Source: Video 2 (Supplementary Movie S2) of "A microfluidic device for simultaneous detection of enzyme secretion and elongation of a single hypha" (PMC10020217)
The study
The authors build a PDMS microfluidic device that traps single conidia of the filamentous fungus Trichoderma reesei and guides each hypha into its own narrow channel, so that growth, morphology and cellulase production can be followed in individual hyphae under continuous medium supply.

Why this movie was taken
It is part of a test of whether the device is useful for watching processes inside a hypha. The strain is QM9414 expressing histone H2B fused to AcGFP1, which marks nuclei (green), overlaid on bright-field (grey). It is a single-panel confocal time-lapse of part of a hypha that includes a septum (a cross-wall), in a growth channel 7.5 µm wide. Frames are 10 s apart, 40 frames, with the printed clock running from 0:00:00 to 0:06:30. Scale bar 10 µm. The growth medium and the direction of the hyphal tip are not stated for this movie.

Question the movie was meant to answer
How do nuclei behave in the region of a septum over several minutes, in position, shape and number on each side?

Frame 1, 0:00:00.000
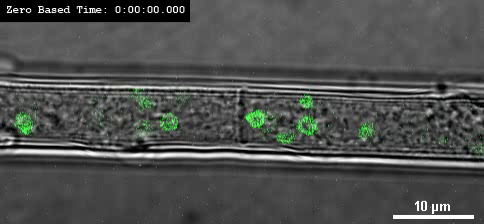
This is a stretch of *Trichoderma reesei* hypha divided by a septum into two compartments, each a shared cytoplasm holding several nuclei. In filamentous ascomycetes such a cross-wall normally keeps a central pore, through which cytoplasm, organelles and sometimes nuclei pass; Woronin bodies can plug it after damage. Nuclei are moved by microtubule motors and by bulk cytoplasmic flow, which turgor and tip growth drive. H2B-AcGFP1 is built into chromatin, so it reports each nucleus's position, outline and, if mitosis occurs, condensation. The movie asks whether the septum holds nuclei apart or lets them move and deform around it.

At the start, granular cytoplasm fills both compartments and the septum spans the hypha; its pore is not resolved. Several nuclei, about 2 µm across, lie on each side, with fainter ones probably out of the focal plane, so exact counts are unsafe. Some have a dim centre, perhaps a nucleolus excluding histone. None shows clearly condensed or paired chromatin, so nothing suggests mitosis. One bright nucleus sits within about 1 µm of the septum, near mid-width, and tapers toward it. It may be pulled or pushed toward the pore, or may have just emerged from it; one frame cannot distinguish these.

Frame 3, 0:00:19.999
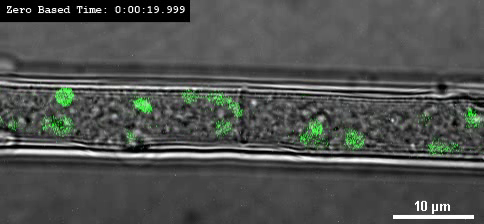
Bulk cytoplasmic flow is probably carrying nuclei along the hypha and through the septal pore. In both compartments most nuclei that can be matched move the same way, about 3-5 µm every 10 s (0.3-0.5 µm/s), while the septum stays in place. Such shared movement fits pressure-driven flow better than nuclei hauled independently by motors, although motors may contribute. Matches across 10 s gaps remain tentative.

The nucleus that had tapered toward the septum is most likely the rounder one that then moved away downstream. This favours the "just emerged" reading: chromatin and nuclear envelope were squeezed, then recoiled.

Upstream, nuclei have now arrived at the septum. One nucleus, or possibly two overlapping, forms a curved, elongated band bending from near the side wall toward mid-septum, as expected if flow converges on a narrow central pore. No nucleus has been caught actually crossing. Nuclei entering, leaving and changing focus prevent reliable counts, and none shows mitotic figures.

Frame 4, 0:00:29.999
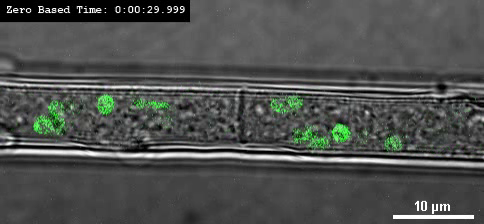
Nuclei are probably crossing the septum within this 10 s gap. The nuclei gathered upstream of the cross-wall, including the bent band, are gone, leaving about 9 µm almost free of H2B signal, while a new pair lies about 4-7 µm beyond it. This fits transport through an open pore, where flow should speed up in the constriction, although the passage fell between frames, and nuclei moving out of the optical section on one side and into it on the other could mimic it. The downstream pair is not obviously stretched, suggesting any squeezing was brief and elastic.

Flow elsewhere is uneven: a bright upstream nucleus and one downstream probably each advanced about 5 µm, another downstream about 3 µm, and dimmer nuclei near the side wall may have lagged. Drag near the wall or microtubule tethering could explain this.

Upstream, well away from the septum, a thin signal about 4 µm long lies along the hypha. It is either one stretched nucleus or two in line; if one, deformation is not confined to the pore.

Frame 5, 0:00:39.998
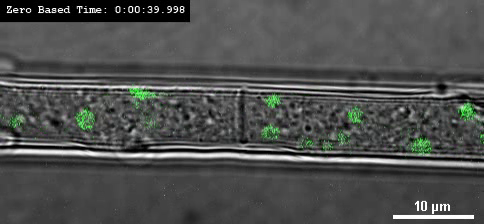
Cytoplasmic flow is still carrying nuclei toward the septum, but the stretch just before the cross-wall has not refilled. The upstream nuclei shift together by about 4 µm (0.4 µm/s), which fits their new arrangement much better than a retreat. On this reading the large round nucleus seen before is the one now flattened against the side wall, about 4 µm long, and a member of the cluster behind it has become the round one. A flattened shape at the wall would fit shear there, though two overlapping nuclei remain possible.

About 10 µm upstream of the septum stays almost free of H2B signal. The stretched signal that should have led the advance cannot be identified; it may have left the optical section or survive as the dim nucleus nearby.

Across the septum, two nuclei lie about 4 µm from it without any visible predecessor upstream. They may have risen into focus, or belong to the earlier pair after a small backward drift; a local reversal there cannot be excluded, because downstream matches are ambiguous. No nucleus is caught in the pore, and none looks mitotic.

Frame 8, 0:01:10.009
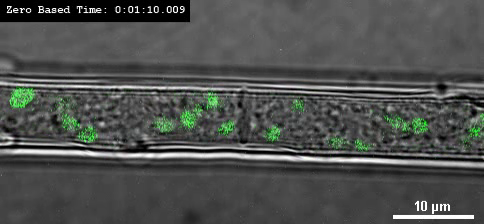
Cytoplasmic flow keeps carrying nuclei along the hypha, and they are now collecting upstream of the septum. The 10 µm of cytoplasm that was empty now holds about five nuclei, while those across the septum mostly move away from it.

Advance is uneven. The leading nuclei upstream crept only about 1.5 µm in each of the last two 10 s steps, while some nuclei elsewhere near mid-width probably made about 4 µm. Slower flow near walls and in the corners beside a narrow pore could explain this, as could microtubule tethering.

The signal flattened along the wall became compact, about 2 µm across, within 10 s while moving nearly 4 µm toward the septum, suggesting elastic recoil or simple reorientation.

At 60 s a nucleus appeared about 2.5 µm beyond the septum, then moved away. It may have crossed, but movement into the optical section is equally possible. None was caught in the pore, and none looks clearly mitotic.

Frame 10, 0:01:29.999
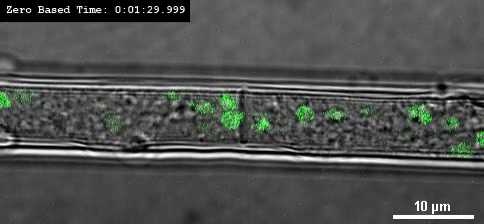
The septum acts as a bottleneck rather than a barrier: nuclei again collect upstream, and some probably pass through. In the first 10 s the nuclei closest to the cross-wall vanished, leaving about 5 µm nearly free of H2B signal, but the count downstream did not clearly rise, so crossing and loss of focus are both possible. By 90 s two nuclei lie side by side against the upstream face; the larger, near mid-width, has a short point touching the septum, as expected if flow draws chromatin into a central pore. A new nucleus sits about 2.5 µm beyond the septum, with a faint tail possibly left from squeezing through.

Farther downstream, likely matches advanced 3-4 µm in the last 10 s, in the same direction as before. One upstream nucleus lay flattened along the side wall at 80 s; it may be one of the rounder pair now at the septum, which would again suggest elastic chromatin. None appears mitotic.

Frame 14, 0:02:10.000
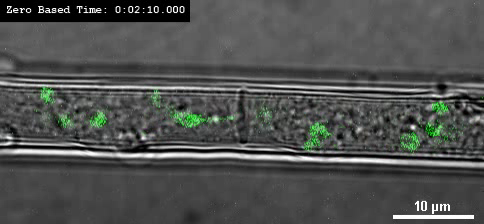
Local pulling forces now seem to be stretching a nucleus toward the septum. At 130 s, one upstream nucleus has a body about 4 µm long and draws out another 4 µm into a thin H2B thread, ending about 1 µm short of the septum at mid-width. This is the clearest deformation so far. It fits flow accelerating into a central pore, though microtubule motors pulling one end, a tail left by a retreating nucleus, or several nuclei in line are also possible. The single thread does not resemble two separating mitotic chromatin masses.

The pair at the upstream face was gone by 100 s, leaving that cytoplasm nearly empty, yet the downstream count did not clearly rise, so crossing is plausible but unproven. Upstream, nuclei then refilled the space, with likely matches advancing 4-6 µm per 10 s. One reached the septum near the side wall at 120 s and disappeared by 130 s.

Downstream nuclei were slower, about 1-2 µm per step, and one may have drifted back, so transport is uneven along the hypha.

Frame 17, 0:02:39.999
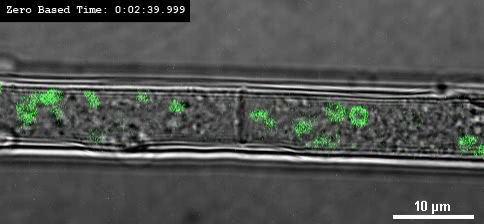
At least one nucleus now probably crosses the septum, with the best evidence so far. By 140 s the thread-drawing nucleus and most of its upstream neighbours were gone, leaving about 16 µm almost free of H2B signal, while the count within 13 µm downstream rose from about three to five or six, including a thin streak about 6 µm long. That favours pulling toward the pore over a retreating tail, though no transit was caught.

Supply is intermittent: the cytoplasm upstream stayed empty at 150 s and had partly refilled by 160 s. Yet nuclei appeared 2-3 µm beyond the septum at both times without visible predecessors upstream, so refocusing or local backflow also contributes.

Downstream, likely matches near mid-width advanced 5-7 µm in the last step, while wall-side signal moved about 1 µm, as expected from wall drag. Rounded nuclei now predominate; one is a clear ring 2.4 µm across, consistent with a nucleolus excluding histone in interphase. Chromatin therefore probably recovers after squeezing.

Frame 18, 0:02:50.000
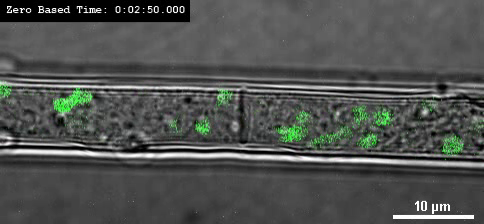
Bulk flow is still the best explanation, and this interval gives the clearest match so far: the two neighbouring rounded nuclei downstream, including the ring, both moved about 3 µm farther from the septum and kept their spacing. Shared speed (0.3 µm/s) suggests cytoplasm carrying them together, although motors moving both equally cannot be excluded. The ring's dim centre is no longer distinct, probably through rotation or a small focal shift.

Upstream, two bright nuclei advanced about 4-5 µm and now touch or overlap as a 5 µm dumbbell. Their likely predecessors were already separate bodies, so this is probably crowding, not mitotic division.

Crossing gains no new support: the first 4 µm beyond the septum is empty, and the extra downstream nucleus could be half of the earlier two-lobed signal. A faint streak about 5 µm long near the downstream wall is either one nucleus stretched by shear or several in line. A nucleus has meanwhile neared the septum's upstream side by the wall, without visible tapering.

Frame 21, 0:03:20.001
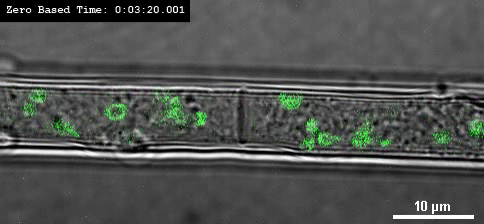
Flow still appears to carry nuclei toward and beyond the septum, but in pulses felt on both sides. Between 180 and 190 s, likely matches on both sides moved only about 1-2 µm or less, although one mid-width nucleus downstream probably made nearly 4 µm. By 200 s, an upstream nucleus recognisable by its ring had advanced about 6 µm (0.6 µm/s), and nuclei beyond the septum probably also moved 5-6 µm, leaving the first 4-5 µm there empty. A pause and a surge shared across the cross-wall fit one stream through an open pore. The ring persists during this run, which fits an interphase nucleus with a histone-poor nucleolus carried without marked deformation.

Crossing gains modest support: a faint nucleus lay about 1 µm upstream of the septum at 180 s, and by 190 s it was gone while two nuclei lay about 3 and 5 µm beyond. One upstream candidate cannot account for both, so nuclei entering focus must contribute, and no transit was caught.

By 200 s several nuclei had gathered 5-10 µm upstream, and one near the side wall tapers toward the septum though 20 µm from it, suggesting shear or motor pulling can deform nuclei far from the pore. None looks mitotic.

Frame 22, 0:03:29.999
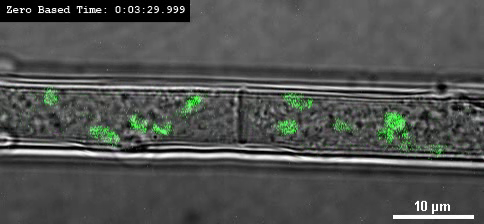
Flow probably still carries nuclei away from the upstream side, slowing near the walls. Downstream, a likely mid-width match and the large clustered nuclei advanced about 4 µm, while the nucleus against the side wall moved only about 1 µm and now looks flattened along it, as wall drag or shear would produce. Upstream, the tapered wall-side nucleus advanced about 5 µm and remains elongated, so being near a wall does not always slow a nucleus.

Crossing gains little support here. The compact nucleus 5 µm upstream of the septum is no longer recognisable and a rounded one now lies about 6 µm beyond it, but linking them requires about 1.1 µm/s, nearly twice the fastest earlier match. An oblique nucleus about 3 µm long now lies about 6 µm upstream, so the compact one may simply have shifted sideways and deformed. Slight backflow of a downstream neighbour, or movement into focus, would explain the rounded one.

The ring can no longer be identified among two irregular upstream nuclei, probably through rotation or deformation. None looks mitotic.

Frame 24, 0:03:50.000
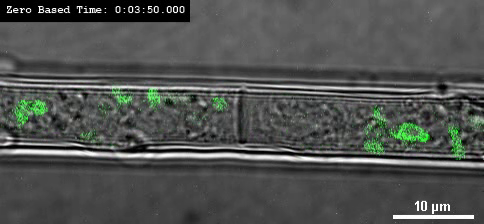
The septum passed few or no visible nuclei in these 20 s, and the cytoplasm beyond it has emptied. That side, which held nuclei about 6, 9 and 13 µm from the cross-wall at 220 s, is nearly free of H2B signal for about 15 µm by 230 s. Flow alone accounts for only part of this: a likely match made about 4 µm, but the two nearest nuclei would have had to travel 8-11 µm in 10 s, faster than any secure match so far. Some probably left the optical section instead. Granular cytoplasm still fills the gap, so only nuclei are missing, and the septum still looks like an intermittent bottleneck.

Upstream, a large bright signal about 5 µm from the septum at 220 s, perhaps two nuclei, is gone; a small round nucleus now lies 2.5 µm from it. It could be the remaining partner of a pair, or the same body partly defocused.

Downstream, a bright ring about 4 µm long has a dim centre, fitting one flattened interphase nucleus or two overlapping. Another signal spans about 4 µm across the hypha, which simple stretching along the flow would not predict; tumbling, tethering or two nuclei in line could. Neither shows convincing mitotic condensation.

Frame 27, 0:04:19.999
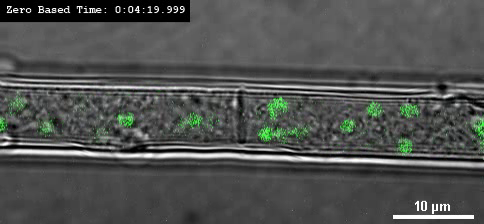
A nucleus is now caught crossing the septum, so the cross-wall has an open pore. At 250 s a bright body about 5 µm long, perhaps more than one nucleus, lies just upstream and narrows into an H2B thread about 0.6 µm wide at its narrowest. The thread crosses near mid-width, within about 0.5 µm of the line on which the 130 s thread pointed, and ends in a small bead about 1.5 µm beyond. Septal pores measured in *T. reesei* average about 0.23 µm [PMC12069525], so a nucleus must deform strongly to pass.

By 260 s the body is gone, the nearest distinct upstream nucleus is about 6 µm away, and two signals lie 3-5 µm downstream. One is compact with a faint trail about 5 µm long leading away from the septum: chromatin not yet recoiled, or several nuclei in line. This makes the 130 s thread more likely an entry into the pore.

Flow or motors could draw the nucleus through. Before this, at 240 s, two nuclei stood about 14 µm downstream, some 3 µm nearer the septum than a similar pair had been, so local backflow is possible. Downstream nuclei then rose from two to about six within 21 µm, too many for this crossing alone, so nuclei entering focus or unseen rapid crossings contribute. None looks mitotic.

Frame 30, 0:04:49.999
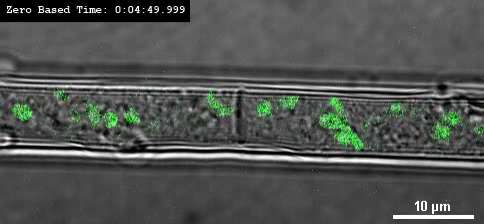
The septum is probably still passing nuclei intermittently, and flow toward its pore seems to be bending one now. This nucleus can be followed tentatively along the upstream side wall, from about 7 to 5 µm from the septum, at only 0.2 µm/s, as wall drag would produce. It now forms an oblique band about 4 µm long, its near end roughly 1 µm from the septum and turned toward mid-width, like the band at 20 s; two overlapping nuclei remain possible.

At 270 s a bright lobed signal lay 1-4 µm beyond the septum and probably separated into two rounded nuclei by 280 s. It may be newly crossed neighbours recovering their shape, or the two signals seen 3-5 µm beyond at 260 s, lingering there or drifting back 1-2 µm. A nucleus 3 µm upstream also vanished by 280 s, but downstream numbers rose too much for it alone, so nuclei entering focus contribute.

By 290 s, several downstream nuclei form an oblique cluster 10-15 µm from the septum. Separate nuclei had been visible just behind and around this region, so uneven flow probably crowded them together; the elongated members need not be mitotic.

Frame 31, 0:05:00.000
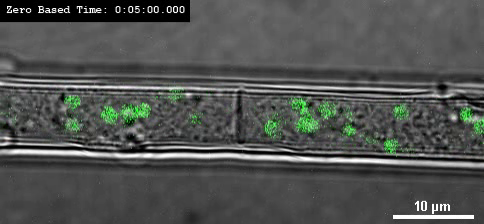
The nucleus, or pair, bent toward the pore has probably crossed the septum. Its band is gone, the nearest upstream H2B signal is now a faint one about 5.5 µm away, and a rounded nucleus lies about 4 µm beyond the cross-wall. If the two nuclei already downstream moved on by about 5 µm, this one is a newcomer, but a slower neighbour shifting sideways, or focal loss of the band, would look similar.

Upstream, a trio probably advanced together by only about 2 µm (0.2 µm/s), so acceleration may be confined to the pore.

The downstream oblique cluster has broken up, and mostly rounded nuclei now occupy the region. This supports crowding rather than mitosis, and suggests its members were not firmly bound. Nearer the septum, a large signal joins a smaller one through a narrow bridge across the hypha; touching or deformed interphase nuclei are likelier than division, as neither body looks clearly condensed.

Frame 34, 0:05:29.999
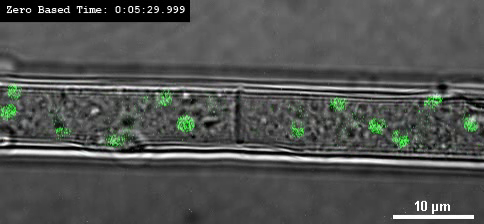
Flow probably keeps carrying nuclei past the septum in uneven pulses. By 310 s, several likely downstream matches had moved 4-5 µm, leaving only faint H2B signal in the first 11 µm beyond the cross-wall, while two nuclei just upstream advanced only about 1 µm. Mean cytoplasmic flow should match across a septum in a hypha of similar width, so wall drag, tethering or mismatching may explain the difference.

The upstream wall-side nucleus then sped up, probably covering 4 µm to lie about 2.5 µm from the septum at 320 s. It was gone by 330 s, yet the nearest downstream nucleus was 7 µm beyond the septum and could be one already there at 320 s, so its crossing is unproven. A round nucleus near the same upstream wall at 330 s lacks a clear predecessor, suggesting refocusing.

The bridged downstream pair is no longer recognisable. A V-shaped signal at 320 s probably became a two-lobed body farther on, more like touching or deformed nuclei than mitosis. Most nuclei now look rounded.

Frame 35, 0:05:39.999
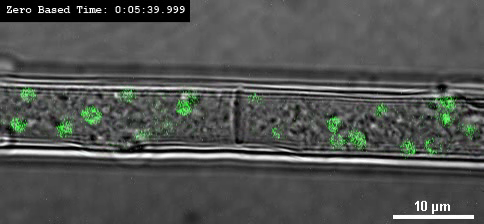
Flow may continue past the septum, but this step is ambiguous. Several downstream nuclei can be matched to positions 4-5 µm farther out (0.4-0.5 µm/s), as nuclei carried in shared cytoplasm would be, with one against the side wall moving only about 2 µm. Their arrangement fits a backward shift of 5-6 µm at least as well, so a brief backflow, or mixing of nuclei from other depths, cannot be excluded. Upstream advances, where matchable, were small, mostly 2-3 µm.

About 6.5 µm upstream of the septum a bright nucleus still stands, nearer the side wall than before; it is probably the one seen there at 330 s, displaced sideways, so it gives no evidence of a crossing. Two faint signals now lie about 2 and 5 µm beyond the cross-wall and have no clear source. Visible nuclei rose on both sides, from about six to eleven downstream, far too many for crossings; most probably moved in depth into the optical section.

The two-lobed downstream body is no longer recognisable. Near its expected place, one nucleus forms an open crescent, consistent with a histone-poor nucleolus; neighbours are mostly round, without mitotic figures.

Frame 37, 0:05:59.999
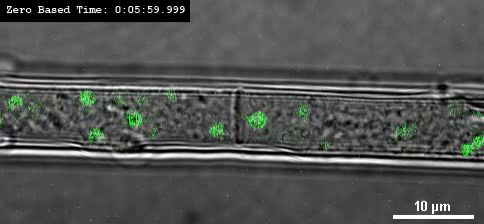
Flow in the original direction probably sped up on both sides of the septum together. The upstream ring-shaped nucleus likely advanced about 2 µm, then 3 µm, in successive 10 s steps. The two faint nuclei beyond the cross-wall also made about 2 µm and then roughly 4 µm. Such shared acceleration fits cytoplasm moving as one stream through an open pore better than nuclei hauled separately by motors. The stretch without nuclei behind the downstream group also moved on, as a gap in a stream would.

Crossing remains uncertain. The bright nuclei 6 µm upstream had gone by 350 s without a clear arrival beyond. By 360 s a bright, rounded nucleus lies about 2.5 µm past the septum at mid-width, but its predecessor is unclear; it may have crossed and recoiled, or come into focus from faint signal nearby.

Rings seen on both sides at 350 s fit interphase nuclei with histone-poor nucleoli. Two touching bodies by the far downstream wall probably reflect crowding, not mitosis.

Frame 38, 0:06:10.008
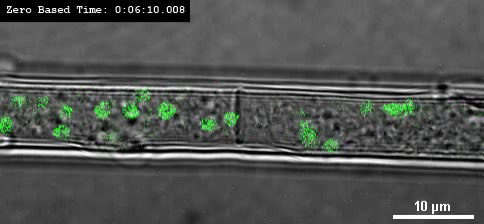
Nuclei are queueing at the pore again while cytoplasm beyond the septum runs ahead, so the cross-wall is probably passing flow but holding nuclei back briefly. One nucleus now touches the upstream face close to mid-width, and another waits about 3.5 µm from the septum. The leading one is probably the nucleus seen 2.5 µm away before, having crept only about 2 µm. It is compact with no thread into the pore, so it has not visibly begun to squeeze through.

Downstream, the bright nucleus just past the septum probably moved about 6.5 µm and may now be the body elongated across the hypha, or part of an overlapping pair. The first 7 µm or so beyond the cross-wall is left almost free of H2B signal. A wall-side neighbour shifted less than 1 µm, again consistent with wall drag.

More nuclei are bright upstream, too many for certain matching; supply and refocusing probably both contribute. A 4 µm signal farther downstream could be one stretched nucleus or two in line, without clear mitotic condensation.

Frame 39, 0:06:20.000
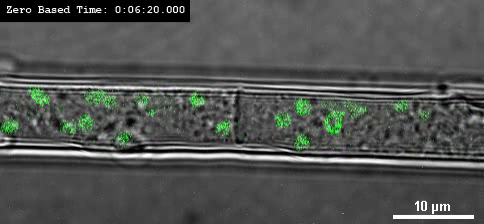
The queue at the pore may have released its leading nucleus. The one touching the septum's upstream face is gone, and a rounded nucleus now lies about 5.5 µm beyond, near mid-width. This link needs about 0.65 µm/s, close to the fastest earlier matches, and would again suggest rapid recovery after squeezing, though no transit was caught. The nucleus waiting behind probably moved up only 2 µm, to within 2 µm of the septum, with a modest taper but no thread.

The downstream nuclei allow another reading. Two other nuclei now sit about 8 µm beyond the septum near opposite walls. The mid-width nucleus at 5.5 µm and the wall-side one at 8 µm could be the pair that lay about 9 and 12 µm out, both drifted back 3-4 µm; then none of them need be a newcomer from the pore.

If flow went forward, the body elongated across the hypha advanced 3-4 µm and became a ring about 3 by 2.3 µm, fitting an interphase nucleus with a histone-poor nucleolus after reorientation or recoil, rather than mitosis. The 4 µm signal is no longer recognisable; it may have dimmed as it moved on.

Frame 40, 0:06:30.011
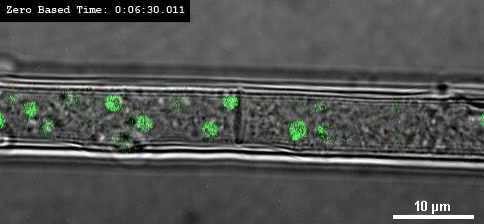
The septum again holds a nucleus back at its upstream face. The one that was about 5 µm away has probably advanced 4 µm (0.4 µm/s) along the side wall and now sits in the corner against the cross-wall, blunt and with no thread, so it shows no sign of entering the pore.

The tapered nucleus is gone from its place. It may have crossed unseen, or it may be the round nucleus now 3.5 µm upstream, having drifted back 1-2 µm. Downstream does not settle it: the nuclei there may have advanced 2-3 µm each, which leaves no newcomer, or the large ring may have drifted back about 4.5 µm to become the bright rounded nucleus 7.5 µm from the septum.

No ring remains at its former place and few nuclei remain farther out; some probably moved out of the optical section. A nearby crescent probably reflects a nucleolus excluding histone.

Over the movie, the septum acts as an open but intermittent bottleneck: one crossing was caught, others are inferred, and no clear mitosis appeared.

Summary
The septum divides the hypha into two multinucleate compartments but leaves an open pore. Cytoplasmic flow is the likeliest carrier of nuclei: taken over the whole movie, nuclei in both compartments shift the same way, most often by about 3 µm per 10 s (0.3 µm/s), with secure matches spanning 0.2-0.6 µm/s. The trend is clearer upstream; some downstream steps (near 240, 270, 340 and 380-390 s) fit a brief backward drift as well or better. Motors may contribute. Nuclei repeatedly gathered upstream of the cross-wall (20, 70, 90 and 370 s), and that cytoplasm then often cleared. At 130 s one drew out a thread toward the septum. At 250 s a thread from a nucleus, or more than one, passed through near mid-width, close to the line of the first thread, to a bead beyond, and by 260 s the upstream body had gone. Other crossings, such as near 300 s, are inferred. Supply to the downstream side was uneven: about 15 µm stood nearly empty at 230 s, and many nuclei were present at 340 s. At 390 s one nucleus rested against the upstream face. No clear mitosis appeared.

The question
The movie answers this partly. Position: nuclei move along both compartments, pause at the septum and can pass it, as 250-260 s shows best. Shape: they are mostly round or ring-like, about 2 µm across, but some bend, flatten or draw into threads near the pore (20, 130, 250 s), and probably round up afterwards. Number: visible nuclei on each side rise and fall without steady accumulation, but these are not true counts, because nuclei leave the field and the optical section. Sampling every 10 s misses most transits and makes matches tentative, so crossing rate and net transfer cannot be measured. Streaming in *T. reesei* runs tipward in the first three cells [PMC12069525], but without the tip's position this flow cannot be called tipward.

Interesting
Nuclei probably recover quickly after squeezing. The thread at 250 s was followed at 260 s by a compact signal with a faint trail, and round nuclei often lay just beyond the septum, though pores in this species average only about 0.23 µm [PMC12069525]. This suggests elastic chromatin and envelope. Confidence is moderate; sub-second imaging with a nuclear-envelope marker would test it.

Nuclei pass in bursts separated by empty cytoplasm (40, 140, 230 s). Both sides paused and probably surged together at 180-200 s, and perhaps again at 340-360 s, which points to pulsed flow; queueing at the pore or a narrowing pore could add to it. Confidence is moderate that supply is uneven, low about why. Volumetric imaging with tracer particles and a labelled Woronin-body protein could separate these.

Some nuclei lag or flatten at side walls, yet a tapered one advanced about 5 µm by 210 s, far from the pore. The study's Movie S4 shows a nucleus stretching and travelling against its neighbours with no septum visible beside it, and in the oomycete *Phytophthora* benomyl reduces such stretching [PMC6775453], so shear and microtubule pulling may both act. Confidence is low to moderate; tracking nuclei with labelled microtubules, before and after depolymerisation, alongside tracers to check that flow persists, would distinguish them.

